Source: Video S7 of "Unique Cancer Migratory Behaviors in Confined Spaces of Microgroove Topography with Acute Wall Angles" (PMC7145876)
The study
The authors culture human mammary epithelial cell lines (normal MCF10A, non-invasive breast cancer MCF7, invasive breast cancer MDAMB231) on fibronectin-coated PDMS carrying microgrooves 100 µm wide and 40 µm high, with wall angles from 60 to 120°, and measure speed and persistence of migration.

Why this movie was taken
It is the MCF7 example along an acute-angle wall (under 90°; exact angle not stated), one of a set covering cell types and wall angles. No drug treatment is mentioned. Single panel, transmitted light, 10× objective, no fluorescent marker. Imaging began 24 h after seeding. The long horizontal band is presumably the groove wall, but it is not labelled. Frames are 5 min apart; the printed clock runs from -1:25 to 3:15 (h:min, consistent with 57 frames); what time zero marks is not stated. Printed scale bar 100 µm.

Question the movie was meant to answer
How do MCF7 cells at an acute-angle wall behave over time, in shape, position and movement?

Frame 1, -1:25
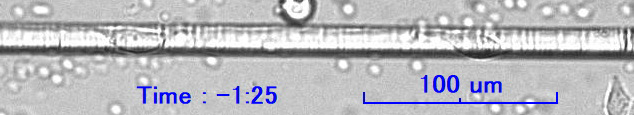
MCF7 cells are weakly invasive mammary carcinoma cells that keep epithelial character. They grip fibronectin through integrins, push out actin-driven protrusions at the front and use actomyosin contraction to draw up the rear. Here they sit on fibronectin-coated PDMS where a wall meets a floor at less than 90°, so a cell in that corner can adhere to two surfaces at once. In other cells, such edges and grooves often bias adhesions and stress fibres along their length, turning a random walk into movement along one axis. The experiment asks whether an acute wall does this for MCF7, and how speed, persistence and shape respond.

At the start, a day after seeding, two cells are already attached and drawn out along the presumed wall. Each keeps a nearly straight margin along one edge of it (the far edge, probably the acute corner itself), while its body, 25–30 µm long, bulges across to the opposite, near edge. Thin processes, faint against the wall's striations, run along the far edge: nearly 20 µm to the left of each body and 10–15 µm to the right of the left cell's, so the cells span roughly 45–60 µm. They are probably actin-driven, but one frame cannot tell growth from withdrawal. A rounded, refractile cell about 18 µm across lies beside the wall; it could be mitotic, loosely attached or dying. Another cell, away from the wall, is spread with a pointed end and shares a border with a neighbour at the field's margin, so it belongs to a group. A single frame cannot show which cells are migrating.

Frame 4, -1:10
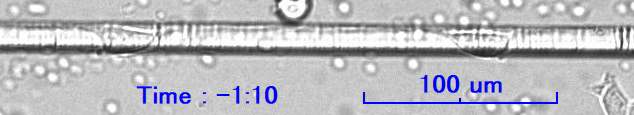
The MCF7 wall cells are protruding much more than they are travelling, and mainly along the wall. The left cell's leftward process lengthens along the far edge by nearly 30 µm in 10 min, reaching about 45 µm beyond its body at -1:15. The right cell sends out a new process from its right end, about 20 µm beyond its body by -1:10, while its left process first shortens by several micrometres and then regrows. Growth of 2–3 µm/min held to a line is probably actin-driven, with adhesion favoured along that edge. The bodies lag: the left one shifts about 3 µm leftward and the right one about 5 µm rightward.

Across the near edge, the left cell briefly puts a small ruffle onto the adjoining surface at -1:15, and most of it is gone by -1:10.

The cell away from the wall turns its single pointed end into a ragged, branched margin, with extensions reaching several micrometres sideways while its body stays almost in place. This is probably Rac- and Arp2/3-driven ruffling that tests the fibronectin, and the neighbour it adjoins may help hold it.

The rounded cell neither spreads nor divides, so mitosis, weak attachment and death all remain possible.

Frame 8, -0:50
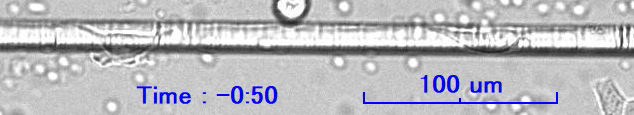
Both wall cells redirect their protrusion. The left cell withdraws its long far-edge process by some 25 µm between -1:10 and -0:55, while committing membrane across the near edge: a small point over the edge at -1:00, a ragged sheet about 10 µm out by -0:55, and by -0:50 a ruffle spread over roughly 30 µm of the edge. The body stays put, so this is probably a lamellipodium driven by branched actin that has not yet gained traction. By -0:50 its left process lengthens again, so the cell is extending in two directions rather than polarising along one.

The right cell repolarises along the far edge. Its left process reaches about 45 µm beyond the body at -1:05 and then retracts by more than 25 µm, as the right one grows to almost 40 µm beyond the body by -0:50. The two ends may be competing for actin or membrane. Its body compacts at -1:05, then flattens and lengthens, with a fine protrusion at its right end, but its bulge hardly moves.

The off-wall cell pulls in its branched extensions and ends with a smoother, blunt margin, so that protrusion did not lead to travel. The rounded cell remains unspread and undivided.

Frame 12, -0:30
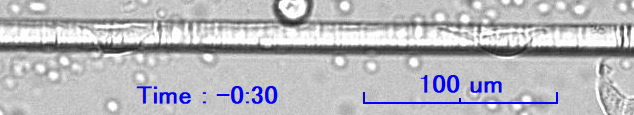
The two wall cells now diverge: the right one translates along the wall, while the left one gives up its ground on the adjoining surface. The right cell's bulge moves about 7–8 µm rightward in 20 min, and its tapered left end follows by several micrometres. Its long right process shortens at the same time, from almost 40 to about 10 µm beyond the body. A process that shortens as the body advances toward it fits adhesions near its tip bearing traction, though partial withdrawal would look similar. A small spike crosses the near edge at -0:40 and is lost.

The left cell's ragged ruffle smooths into a sheet by -0:45, then withdraws steadily to a thin rim. Its straight margin moves back by about 3 µm to the far edge, and its left process also draws in. Probably its adhesions over the near edge failed to mature and contraction pulled the sheet back, so the cell is shifting across the wall rather than along it.

The off-wall cell renews ruffling and extends a lamella about 10 µm toward the wall, touching or almost touching its near edge by -0:30. Its granular body, bordering its neighbour, barely moves. The rounded cell is unchanged.

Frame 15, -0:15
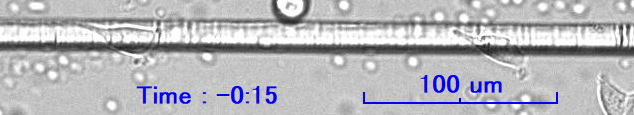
The right MCF7 cell stops moving along the wall and turns across it. Its right process on the far edge is gone by -0:20. A small ruffle crosses the near edge at -0:25, and by -0:20 it leads a smooth-sided lobe, whose ruffled tip is 12–13 µm past the edge by -0:15. Meanwhile its left tail is drawn in by nearly 10 µm, leaving the cell slanted across the wall. This time the protrusion lasts and the body follows it, so adhesions on the adjoining surface are probably bearing traction.

The left cell does the opposite and commits to the wall's axis. Its left process grows along the far edge by at least 35 µm in 15 min, running out of view more than 50 µm beyond the body. At the near edge its rim is withdrawn by -0:25, and a small ruffle then appears about 10 µm further right. Its far-edge margin straightens, probably an actomyosin cable under tension between adhesions.

The off-wall cell still touches the wall's near edge at -0:25, then loses most of its lamella, retracting about 8 µm by -0:20; contact with the wall did not hold it. The rounded cell is unchanged. The wall guides the longest protrusion here but does not confine the right cell to its axis.

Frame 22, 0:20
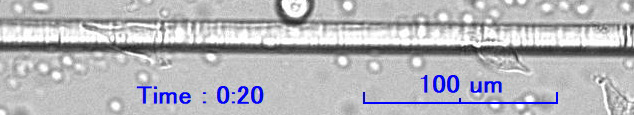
The right MCF7 cell moves most of its body across the near edge by drawing up its rear, but does not finish crossing. Its leading tip gains only a couple of micrometres by -0:10 and then draws back, while its tail leaves the far edge by 0:05 and its granular body slides past the near edge. This fits traction passing to adhesions on the adjoining surface while actomyosin contraction peels off those on the far edge. Its remaining margin still lies on the wall, and from 0:10 to 0:20 the rear shifts a few micrometres back to the left, so residual attachment probably stalls it.

The left cell loses its long process along the far edge. By 0:00 the end has curled off the edge and by 0:05 only about 20 µm remains beyond the body, a withdrawal of at least 30 µm in 10 min, as expected if tip adhesions let go under tension. Meanwhile its small ruffle over the near edge becomes a lasting pointed protrusion with a ruffling tip, which shifts about 10 µm rightward while the body remains on the wall.

The off-wall cell fans a ruffle at its tip, then tapers as its body and its border with the neighbour draw away from the wall. The rounded cell remains unspread and undivided.

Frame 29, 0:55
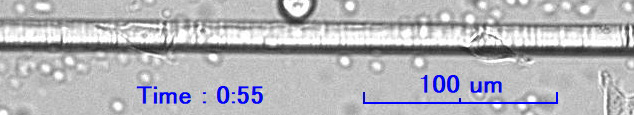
The right MCF7 cell reverses. From 0:25 to 0:35 its granular body slides back over the near edge and several micrometres leftward, and by 0:45–0:50 ruffles on its wall-side margin reach the far edge again. By 0:55 it forms a dome on the wall, with the former front drawn in to a narrow tail carrying a small ruffle. Probably the adhesions beyond the near edge yielded to contraction while those retained on the wall held, and protrusion then restarted at the old rear.

The left cell reverses its direction along the wall. A new process grows from its right end along the far edge from about 0:25, falters at 0:45 when its tip bends off the edge, and extends about 50 µm beyond the body by 0:55. Its left end is drawn in by 5–6 µm and its body moves about 8 µm rightward, so this process probably bears traction. Its oblique protrusion over the near edge fails meanwhile: the ruffle condenses into a dense knob at 0:30, re-forms beside it by 0:40, then withdraws to a short point. Its far-edge margin turns wavy for a time, suggesting eased tension.

The off-wall cell repeatedly fans and narrows its tip without advancing. The rounded cell stays unspread.

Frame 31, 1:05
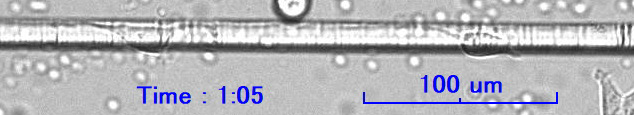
The right MCF7 cell sets up a new front along the far edge, pointing left, opposite to its abandoned advance. A thin process springs from its wall-side dome by 1:00 and reaches roughly 30–35 µm beyond the body by 1:05, its tip advancing about 17 µm in 5 min. The body's left margin steepens at 1:00 and is lower by 1:05, yet moves only about 3 µm, and the old front shortens by a few micrometres and loses its ruffling tip, as expected of a front becoming a rear. Probably Rac-driven protrusion now dominates on the left while contraction draws in the right. This is repolarisation more than migration.

The left cell also switches ends. By 1:05 its right process has shortened by about 25 µm and its tip bends off the edge, while its left process lengthens by about 20 µm. The opposite changes within 10 min suggest that the two ends compete, though they could also be coincidental. Its oblique protrusion is reduced to a low rim just over the near edge.

The off-wall cell keeps ruffling without advance and the rounded cell shows no clear change.

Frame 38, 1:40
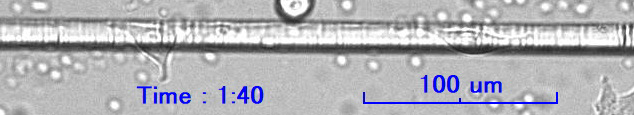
The left MCF7 cell now extends on two surfaces. By 1:10 it has thrust a thin process with a small fanned tip almost 20 µm past the near edge. The process keeps its place along the edge but is longest at 1:20, about 20 µm, and shortens to about 15 µm by 1:40, ruffling and knobbing on the way, while its base broadens into a wedge 6–7 µm over the edge. Its concave flanks suggest that adhesions there hold under actomyosin tension. Along the far edge, its left process collapses, its tip curling off at 1:10, and the left end then draws in steadily; its right process is lost by 1:15 and regrows to over 30 µm by 1:25. The cell body edges rightward by only a few micrometres.

The right cell loses its tail over the near edge by 1:15 and flattens into a lens stretched both ways along the wall. Its left process stays about 30–40 µm long, and a right process extends as far by 1:15–1:20 before retracting to a knob by 1:30. With protrusion at both ends its bulge barely shifts, so neither end has become a dominant front.

The off-wall cell's tip withdraws a few micrometres as its margin ruffles again. The rounded cell is unchanged.

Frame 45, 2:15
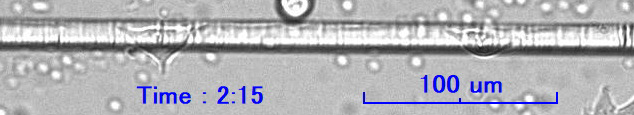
The left MCF7 cell is held between anchorages, stretching along the wall and across the near edge without its body committing to either. Its process on the adjoining surface stays at the same place along the edge but shortens from about 15 to 11 µm. Its right flank sweeps some 10–15 µm along the wall by 2:05, behind a right process that persists on the far edge until 2:00, then both partly retreat. The left flank is drawn in by 2:05, but a small ruffle appears there at the near edge by 2:10–2:15. Concave flanks beside a laterally fixed tip fit durable adhesions under actomyosin tension, with competing protrusions probably cancelling net movement.

The right cell's left process retracts by 1:45, shoots back to about 35 µm by 1:55–2:00 and retracts again by 2:05. It sends fine spikes over the near edge at 1:45, reduced to a small fold by 1:50–1:55. Its right end draws in and it becomes a more compact, granular dome whose centre hardly moves. By 2:15 a new thin process has started from its right end, over 20 µm along the far edge, so it is switching direction again.

The off-wall cell ruffles sideways, and its tip withdraws about 5 µm overall. The rounded cell remains unspread and undivided.

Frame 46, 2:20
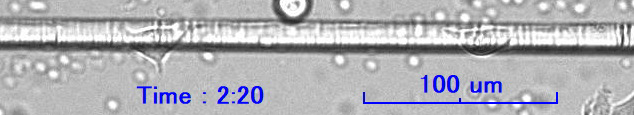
The right MCF7 cell keeps building its new rightward process, which lengthens along the far edge by about 11 µm in five minutes to over 30 µm beyond the body. The dome itself stays put, so protrusion is far ahead of translocation; the process is probably an actin-driven extension following the line of adhesion offered by the edge.

The left wall cell keeps its anchor: its tip on the adjoining surface stays within about 1 µm and the flanks remain concave. The small ruffle on its left flank is gone, so that competing protrusion has failed, while its right process lengthens by several micrometres along the far edge.

The off-wall cell's pointed tip ruffles to both sides, another burst of what is probably Rac- and Arp2/3-driven ruffling, but gains no ground toward the wall. This cell is away from the corner, so its weak persistence cannot be blamed on the wall, but it shares a border with a neighbour, so cell–cell adhesion could be holding it back. The rounded cell is unchanged.

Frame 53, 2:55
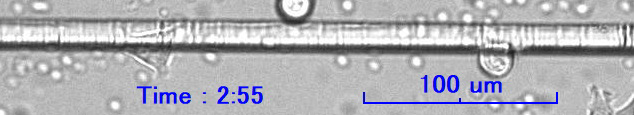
The right MCF7 cell loses its hold on the wall and rounds up. Its rightward process grows along the far edge at about 2 µm/min until 2:30, some 55 µm beyond the body. By 2:35 its end has come off the far edge and swings across the wall, and the body's left end is pulled in, leaving a thin strand that may be a retraction fibre. By 2:40 only a short stub remains on the right and the body lurches about 7 µm toward it, with a small bump on its other side; by 2:45 the cell has let go, sprung back and become a refractile ball about 18 µm across, mostly over the adjoining surface. A thin process at its side is gone by 2:50. Release of the long process followed by recoil suggests that contraction overcame weak adhesions. Mitotic rounding or early death remain possible, but no metaphase plate or division is visible.

The left cell keeps its foothold over the near edge but remodels it: the sharp tip shortens by 2:30, then widens into a ragged lamella about 17 µm out at 2:40, which fluctuates and partly withdraws by 2:55. Its right process on the far edge shrinks to a short end. The off-wall cell narrows and re-fans without advancing; the original rounded cell is unchanged.

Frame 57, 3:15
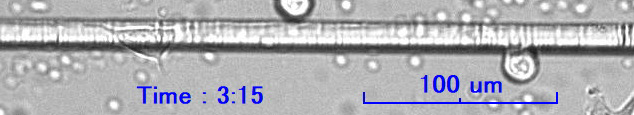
The right MCF7 cell respreads and rounds again without dividing, which makes ordinary mitosis an unlikely reason for its rounding. From 3:00 it flattens along the near edge, with its body and tapered ends spanning over 30 µm by 3:05 and a small process on the right. Its left end then draws in about 15 µm within five minutes, leaving a teardrop that becomes a ball of about 18 µm by 3:15. Its centre ends about 13 µm farther right, probably because contraction peeled off weak left adhesions while right ones held. It makes no visible process on the far edge now, so it has lost that contact.

The left cell shifts its effort back to the far edge. A small ruffle on its left wall margin at 3:00 leads into a process that extends about 15 µm by 3:15, while the lamella over the near edge shrinks to a taut, concave point. The off-wall cell's fan collapses into a knob.

The rounded cell has neither spread nor divided in 4 h 40 min, making ordinary mitosis unlikely. Overall, these MCF7 cells extend long processes along the wall's edge in both directions, but their bodies show little persistent migration.

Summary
MCF7 cells move by coupling actin-driven protrusion to integrin adhesions on fibronectin, then contracting to bring the rear forward. Here protrusion is frequent and often long, but this coupling rarely lasts. Both wall cells repeatedly sent thin processes along the wall's far edge, probably the acute corner, at about 2–3 µm/min and up to 45–55 µm beyond the body, first one way and then the other. The right cell's body shifted about 13 µm along the wall from -1:25 to -0:30, turned across the near edge (-0:15), lost the far edge by 0:05 and had most of its body beyond the near edge, then slid back (0:25–0:35). It extended processes leftward from 1:00 and both ways at 1:10–1:20. A last rightward process reached about 55 µm at 2:30, came off by 2:35, and the cell was a ball by 2:45; it respread from 3:00 and rounded again by 3:15 without dividing. The left cell's process ran left out of view by -0:15, released by 0:00, and was replaced by one pointing right (0:30–1:00). From 1:10 it also held a changing foothold on the adjoining surface, yet its body stayed on the wall. Probably, adhesions often yielded before contraction could move the body, or opposing anchorages held it. The off-wall cell, joined to a neighbour, fanned and narrowed its tip with little advance. The original rounded cell never spread or divided.

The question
The movie answers partly. In shape, the wall cells spent much of the time drawn out along the wall, but also became oblique, wedge-shaped, domed or round. In movement, the far edge guided their longest protrusions, but the bodies did not follow persistently: the left body ranged over about 20 µm and ended only about 5 µm from its start, and the right one ended about 20 µm farther right, most of that gained from 2:35 to 3:15 after it left the far edge. The wall therefore biases protrusion without confining the cells, since both also crossed the near edge. In the paper's example movies at acute walls, an MCF10A cell covered about 250 µm in 2 h 30 min and an MDAMB231 cell about 340 µm in 3 h 20 min, so the contrast is large. It is consistent with MCF7 responding weakly to aligned fibres in other work (PMC11699613). With two MCF7 wall cells, no other angle and the wall inferred, the movie cannot show what the acute angle contributes. The off-wall cell is a poor control, because its neighbour may hold it.

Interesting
First, growth at one end of a wall cell often accompanied withdrawal at the other (right cell -1:05 to -0:50, left cell 0:55 to 1:05), although both ends were sometimes long together. Competing fronts would explain why strong edge-guided protrusion yields little travel. Confidence is high for the processes, low for competition. Imaging a Rac biosensor and paxillin along the edge would test it.

Second, the right cell rounded just after its longest process let go, lurching and springing back, then respread and rounded again. This could be contraction overcoming weak adhesion, or stress; ordinary mitosis seems unlikely. Confidence is high for the sequence, low for the cause. Imaging myosin light chain, a DNA marker and a death dye, with and without low-dose ROCK inhibitor, would separate these.

Third, the left cell kept a foothold over the near edge for about two hours, remodelled but fixed along the edge, although its body did not follow. Mature adhesions may be balanced by others on the far edge. Confidence is moderate for anchorage, low for force balance. Live vinculin imaging and laser cutting of the process should reveal recoil if it is under tension.

